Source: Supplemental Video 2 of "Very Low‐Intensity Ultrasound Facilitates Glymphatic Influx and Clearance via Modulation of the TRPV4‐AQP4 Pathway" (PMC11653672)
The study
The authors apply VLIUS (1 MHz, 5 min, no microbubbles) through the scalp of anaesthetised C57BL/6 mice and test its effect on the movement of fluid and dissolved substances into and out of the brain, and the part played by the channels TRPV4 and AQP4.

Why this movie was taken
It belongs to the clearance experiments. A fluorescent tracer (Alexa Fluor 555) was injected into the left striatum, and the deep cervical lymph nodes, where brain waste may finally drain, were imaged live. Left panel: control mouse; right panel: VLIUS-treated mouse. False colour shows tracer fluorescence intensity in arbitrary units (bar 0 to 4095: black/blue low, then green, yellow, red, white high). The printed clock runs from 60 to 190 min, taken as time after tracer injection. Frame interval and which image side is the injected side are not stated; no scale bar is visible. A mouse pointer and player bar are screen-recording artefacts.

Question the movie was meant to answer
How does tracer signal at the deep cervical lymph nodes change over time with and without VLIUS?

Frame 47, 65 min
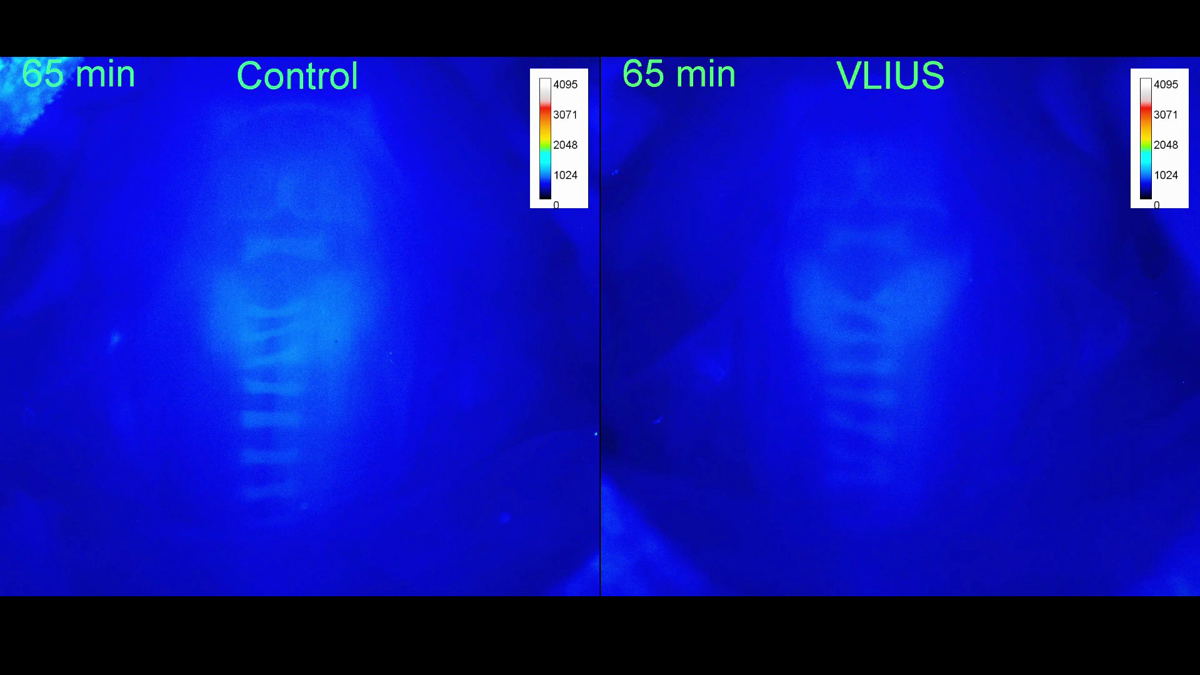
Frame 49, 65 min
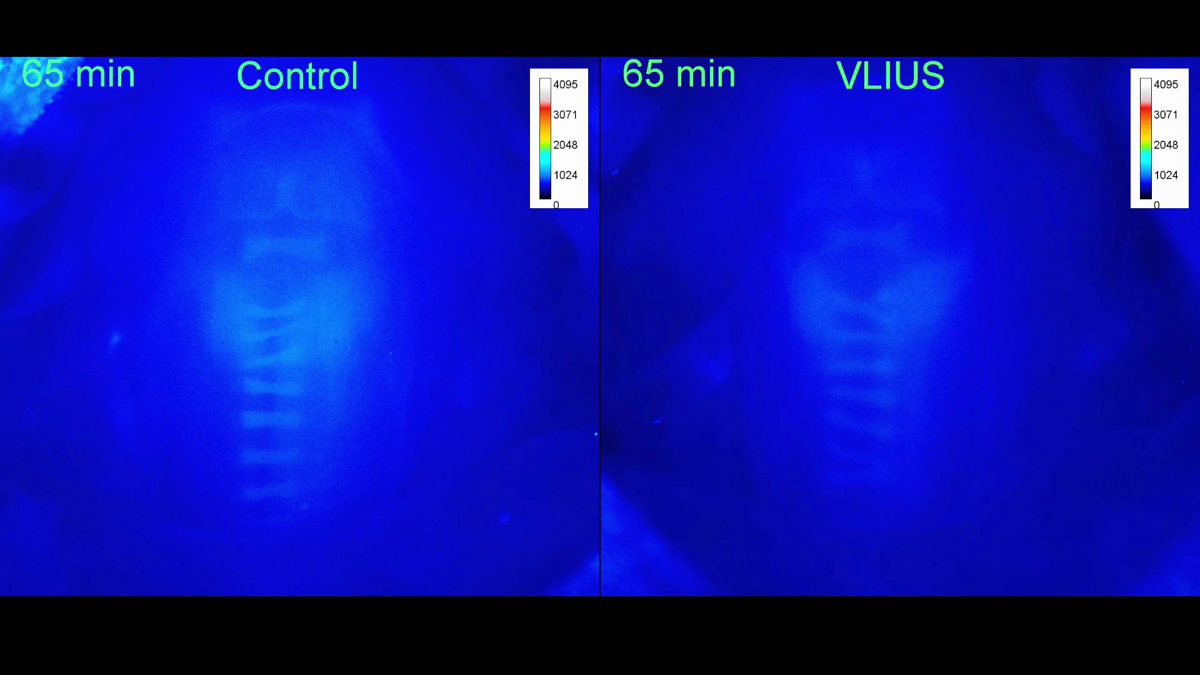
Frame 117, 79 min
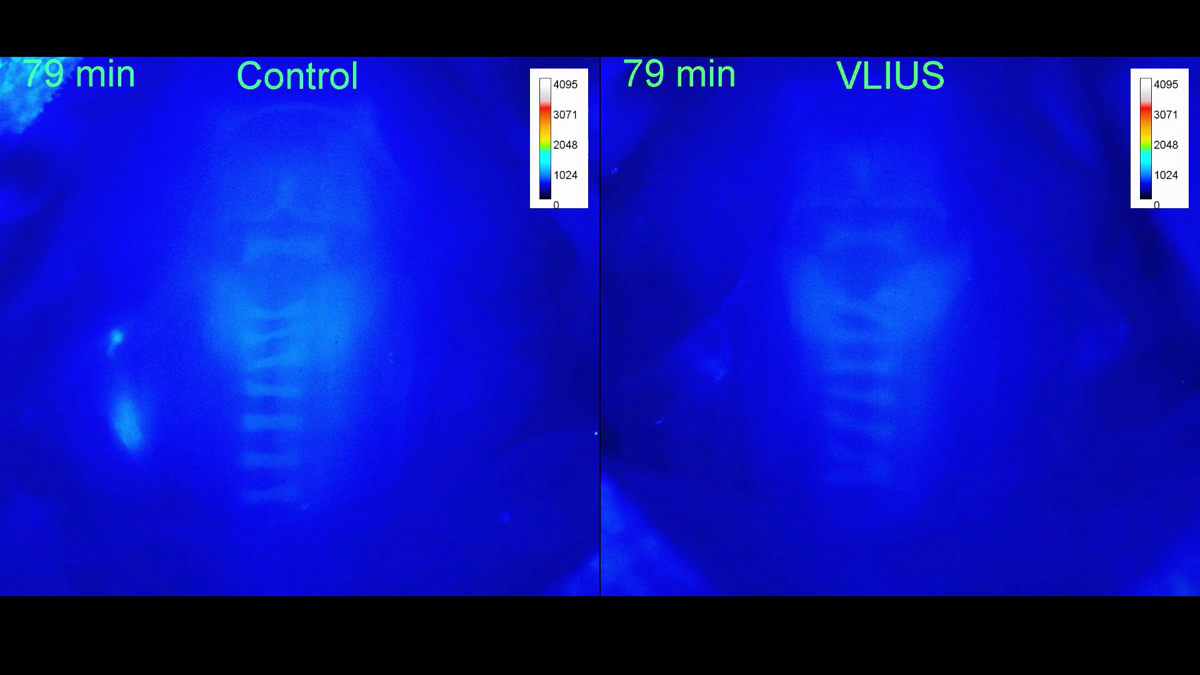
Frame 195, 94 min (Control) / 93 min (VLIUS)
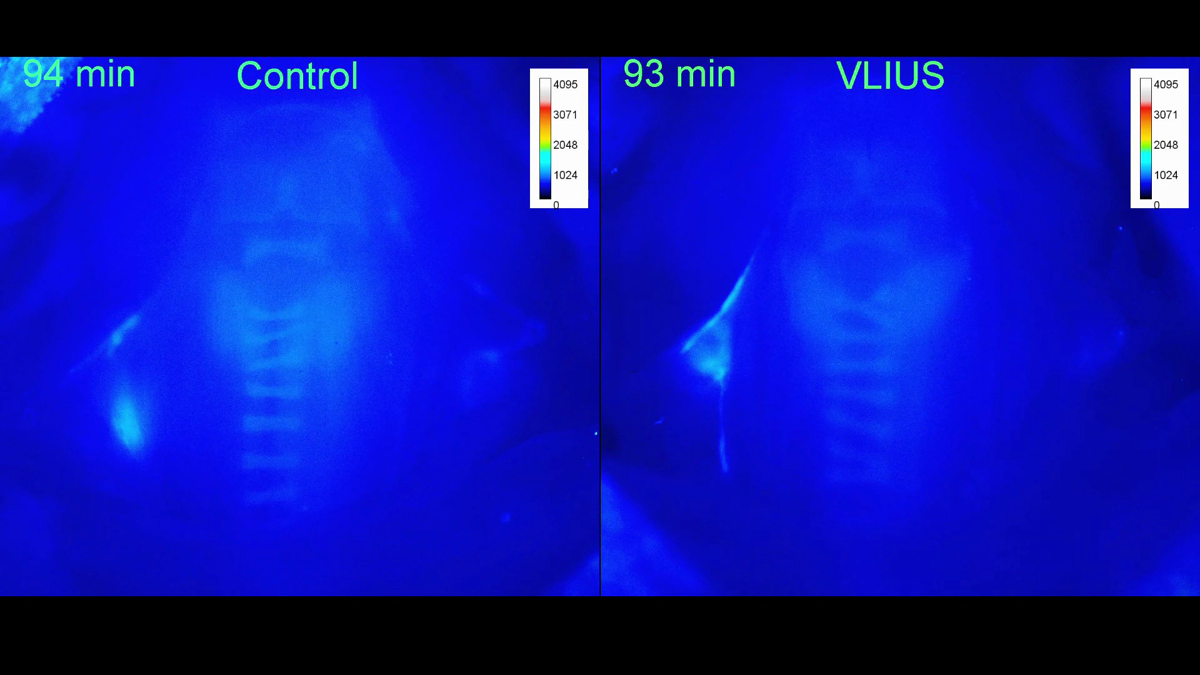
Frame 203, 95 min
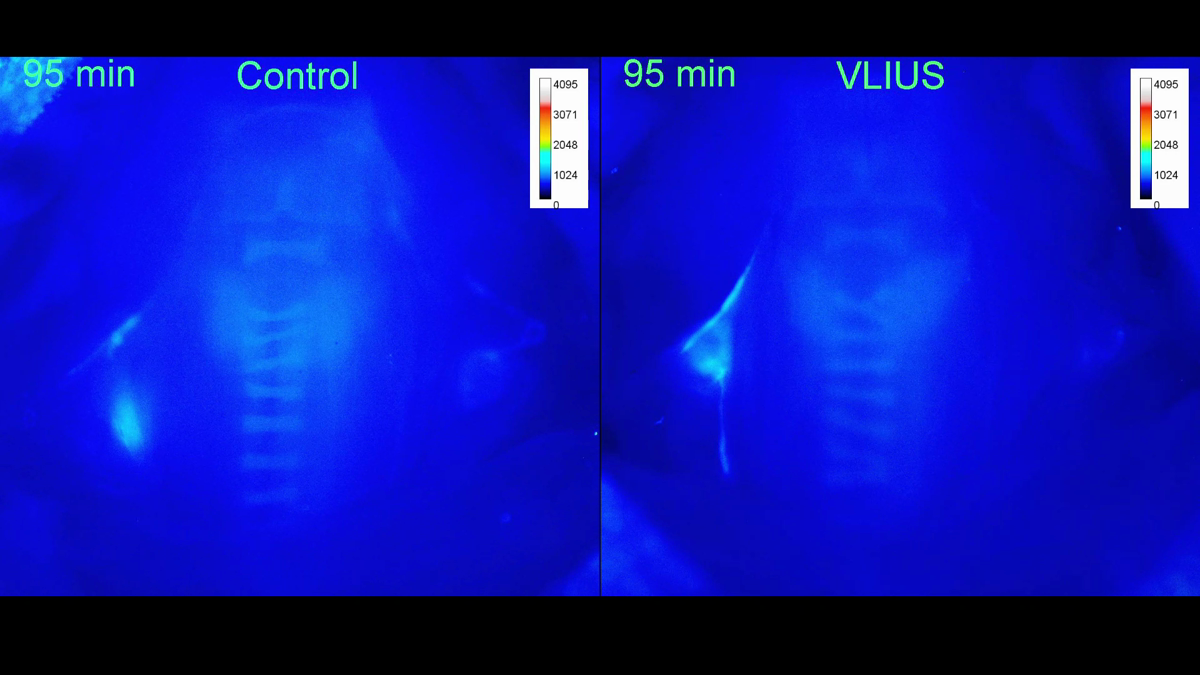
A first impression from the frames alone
The first side to drain is the same image side in both mice and may be contralateral to the injection. Seen: in both mice the node on the same image side fills first (control from about 64 min, VLIUS from about 81 min), and the other side follows (about 88-94 and 103-105 min). The larynx lies above the tracheal rings, so the head is up. Established: in an unmirrored ventral view with the head up, the animal's right is on the viewer's left. Inference: if the image is not flipped, the right node led after a left striatal injection. This would weaken the suggestion in note 5 that the leading side drains the injected striatum. It would fit tracer mixing in CSF and leaving by whichever skull-base or nasal route opens first. A flipped image would restore the ipsilateral reading.

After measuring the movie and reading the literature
Same image-side neck node fills first, side unknown
In two of two filmed mice the lymph node on the left of the picture received brain tracer before its partner, but nothing available shows whether that is the injected side, and the paper's group data lean towards ordinary same-side drainage.

The test that matters cannot be run. To call the early node contralateral one needs the injected side in these mice, the camera orientation, and mice injected on the other side; none is available. What follows concerns two mice.

Tracer placed in one striatum can leave by routes that keep left and right apart, or first mix in cerebrospinal fluid. In 2 of 2 mice the image-left deep cervical node filled first. In the control it passed 20 AU at 67 min and its partner at 92 min, and the lag stayed positive in 108 of 108 variations of box, background and threshold. In the VLIUS mouse the order held in 106 of 108, but the lag ran from under 1 min at the lowest threshold to 24 min at the highest, partly because the right node has a faint outline from the start. Half-maximum times show no left lead: the control reverses and the VLIUS mouse ties. The claim is therefore limited to the early rise. None of 5 sham boxes rose. Vessels leading to the late nodes were late too, and uniform dimming predicts 115 AU in the control right node at frame 181 where 16 was seen.

Which side is this? The Methods say left striatum, yet the schematics and injected slices show tracer on the image right. I found no neck imaging protocol. The other movie has no nodes; its figure version looks rotated, not flipped, which slightly favours unflipped handling. A stronger glow to the image right of the trachea weakly favours an unmirrored view.

Against a contralateral reading, excised nodes at 3 h averaged more on the injected side after VLIUS (Fig 2F), and the VLIUS mouse ends with its left node 2.5 times its partner. Controls in that plot were about equal, so it says nothing about the control mouse, and end amount is not first arrival. I put ipsilateral at about 0.6.

The nearest paper opened found no injection-side effect in unsonicated rats and more ipsilateral uptake with ultrasound (PMC10390479). Mice given ventricular tracer showed no consistent side difference (PMC5681558). Two mice share a leading side by chance half the time.

What is left as new is small: the two nodes of one mouse can differ in early arrival, by about 18-26 min in the control, and Fig 2H does not separate sides. Cause and mechanism are untested.

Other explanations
1. Contralateral lead in these two mice (left injection, unmirrored view): about 0.2-0.25. For: the text says left; larynx above tracheal rings puts the head up; no evidence of flipping between Video 1 and Fig 1G; glow beside the trachea is stronger on image right in 2 of 2 mice (663 v 567 control, 563 v 487 VLIUS), which would suit an oesophagus on the animal's left, a weak cue that exposure or muscle could also give. Against: the VLIUS mouse would run opposite to the Fig 2F group mean. A general contralateral rule is much less likely.
2. No systematic laterality: tracer mixes in CSF and either side may lead (about 0.5 for controls; compatible with either anatomical assignment). For: equal control nodes in Fig 2F; signal along the injected-side ventricle and midline in the representative control slices; two published rodent datasets without a side effect in the absence of ultrasound. Two mice agree on a side by chance half the time. Against: nothing decisive with n = 2.
3. Fixed anatomical or surgical asymmetry (tilt, retraction, compressed vessels, depth): about 0.15-0.2. For: the image-left node lies nearer the midline in both mice. Against: pure attenuation fails the scaling test; impaired flow is not excluded.
4. Colour-map or recording artefact: under 0.03; 0 of 5 sham boxes crossed threshold and the control order survives every background treatment.

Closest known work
Nearest: PMC10390479 (opened in passages): rat intracortical ovalbumin with focused ultrasound; injection side did not affect cervical node uptake without ultrasound; with it, deep nodes ipsilateral to sonication took up more than contralateral (1.4% v 0.5% area, n = 8). Same: one-sided parenchymal tracer, ultrasound, side comparison. Differs: rat, cortex, end point, no arrival times.
PMC5681558 (opened in passages): mouse right-ventricle infusion; no consistent difference between injected-side and contralateral nodes, so sides were averaged. Differs: CSF tracer, no live bilateral order.
PMC10808075 (opened in passages): separate right and left nasopharyngeal branches lead to right and left deep cervical vessels; no match for side-difference terms.
PMC7471332: no left-right timing in the passages read. PMC13596731, PMC10088204: no match for the side terms searched.
Left as new: only the live left-right arrival order and its lag in two mice, with the anatomical side unknown. Ten searches found no report of that order after intrastriatal injection.

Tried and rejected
Attenuation-only explanation: rejected. Pixel-wise onset map with a distant reference: control left 64, right 89 min; VLIUS earliest pixels 74 v 80 min, but haze drift makes a rim of false onsets around the VLIUS larynx, so not relied on. A single VLIUS lag value: rejected because it runs from 0.8 to 24 min with threshold and background. Half-maximum as an arrival measure: rejected as a measure of first arrival because final levels are still rising, but it shows no left lead. Final-fraction thresholds for right afferents: final values near zero. Handedness from the glow beside the trachea: too weak. Video 1 and Fig 1G for orientation: rotation without a flip, but no side mark. Matching excised node shapes in Fig 2E to the movie: not reliable.

